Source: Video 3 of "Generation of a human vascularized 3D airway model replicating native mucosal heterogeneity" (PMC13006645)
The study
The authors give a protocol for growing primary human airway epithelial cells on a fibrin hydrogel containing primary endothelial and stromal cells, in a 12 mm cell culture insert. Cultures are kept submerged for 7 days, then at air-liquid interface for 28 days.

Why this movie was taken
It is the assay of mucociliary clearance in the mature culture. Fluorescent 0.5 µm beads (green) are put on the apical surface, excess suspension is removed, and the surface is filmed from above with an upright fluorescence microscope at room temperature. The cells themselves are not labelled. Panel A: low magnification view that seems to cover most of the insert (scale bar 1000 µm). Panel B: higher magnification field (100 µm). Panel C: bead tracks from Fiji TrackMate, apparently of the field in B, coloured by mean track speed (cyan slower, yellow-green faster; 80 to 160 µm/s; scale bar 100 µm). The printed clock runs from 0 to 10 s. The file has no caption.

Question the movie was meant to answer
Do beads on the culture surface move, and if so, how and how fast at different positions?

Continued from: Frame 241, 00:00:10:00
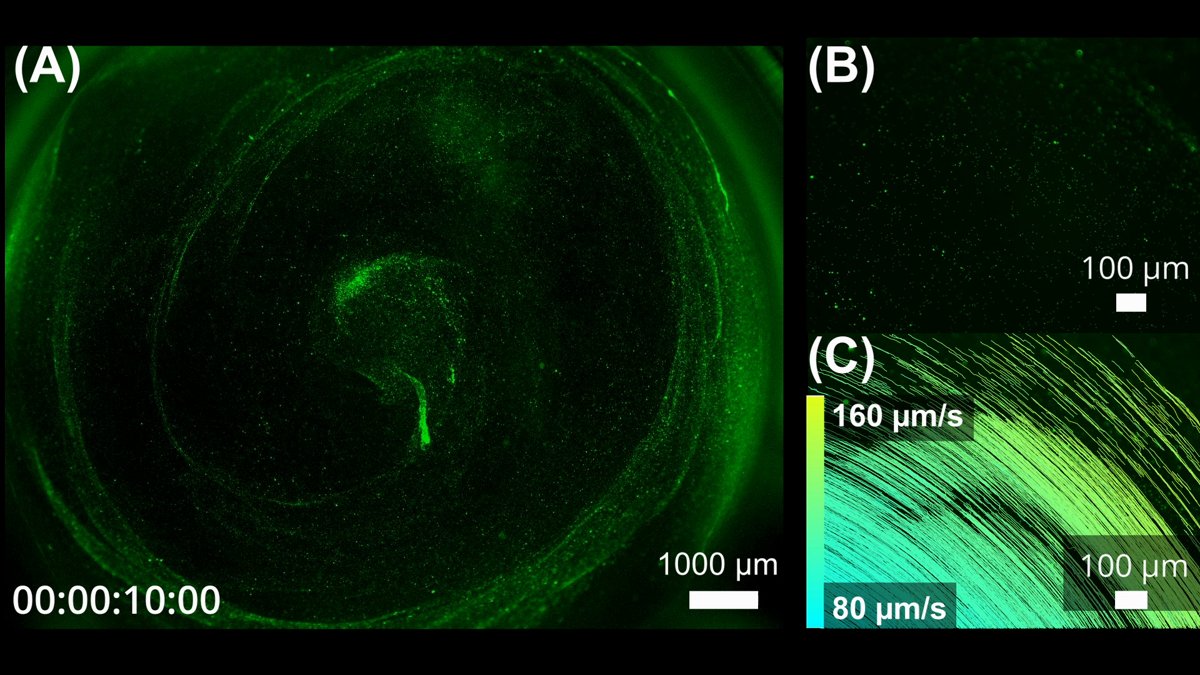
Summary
Multiciliated cells in a mature airway epithelium beat beneath a layer of liquid and mucus, and when many cells align their strokes they move that layer in one direction. Here the closed insert wall probably turns this transport into a loop. From 0 to 10 s the bead-laden surface layer rotates counterclockwise as one vortex spanning most of the insert. The raft of beads, probably held in mucus, swings around a pivot enclosed by the hook. It covers about 0.9 mm and turns about 28° with little distortion, so the clip spans a little under a tenth of a turn. Speeds rise outward to about 240 µm/s near the rim, and the angular rate holds steady throughout. Sustained ciliary beating is the likeliest drive. The cilia are not visible here, but the paper's Video 2 shows a beating ciliated surface with mapped frequencies mostly around 5-13 Hz; whether it is this culture is not stated. A cohesive mucus layer probably pools the push of many cells.

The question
Yes, the beads move, along curved paths around a shared centre. The hook's bright part (about 0.75 mm from the pivot) moves at about 36 µm/s, the raft tip (about 1.9 mm) at about 95 µm/s, beads about 4.5 mm out at about 225 µm/s, and beads just inside the rim (5-5.4 mm) at about 240 µm/s. In the higher magnification field, speeds rise outward from about 85 to 135 µm/s, within the tracks' 80-160 µm/s scale. The frames at 0, 2:04, 5:23, 8:11 and 10:00 show the raft advancing; the tracked pair at 7:05-9:17 gives the speed in the outer band. The movie clearly answers whether and how beads move, and how fast at different positions. It only partly answers the cause, because there is no culture with stopped cilia.

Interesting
First, hook, raft, clump and outer band share one angular rate, about one turn per 128 s, nearly out to the wall. Cultured bronchial epithelium is known to form such "mucus hurricanes", with speed rising about linearly from the centre (PMC4975472), and washing off the mucus can cost the cells their shared beat direction within days (PMC7242329). Mucus may couple cells mechanically across millimetres (moderately sure). Washing or thinning the mucus, then mapping bead speed and beat direction, would test this.

Second, the lower part of the inward-winding bead arc lies about 0.4-0.5 mm farther out at 10:00 than at 0. Rotation carrying an existing spiral does this, so the arc is not a fixed inward flow path. It may record a past, faster inner rotation, or bead loading (low to moderate confidence). Filming from bead loading through several turns would show it forming.

Third, beside the wall at upper right, a long strand stays fixed while a branched bundle slides past it from the first second at about 260-270 µm/s, and has left the view by 8:11. The bundle is probably mucus or bead-coated debris riding the rotating layer; the strand is probably anchored. Beside this strand, rotation falls from its full rate to almost nothing within about half a millimetre, so the mucus is probably sheared hardest there (moderately sure). Mucin staining with close-up filming at the rim would test this.

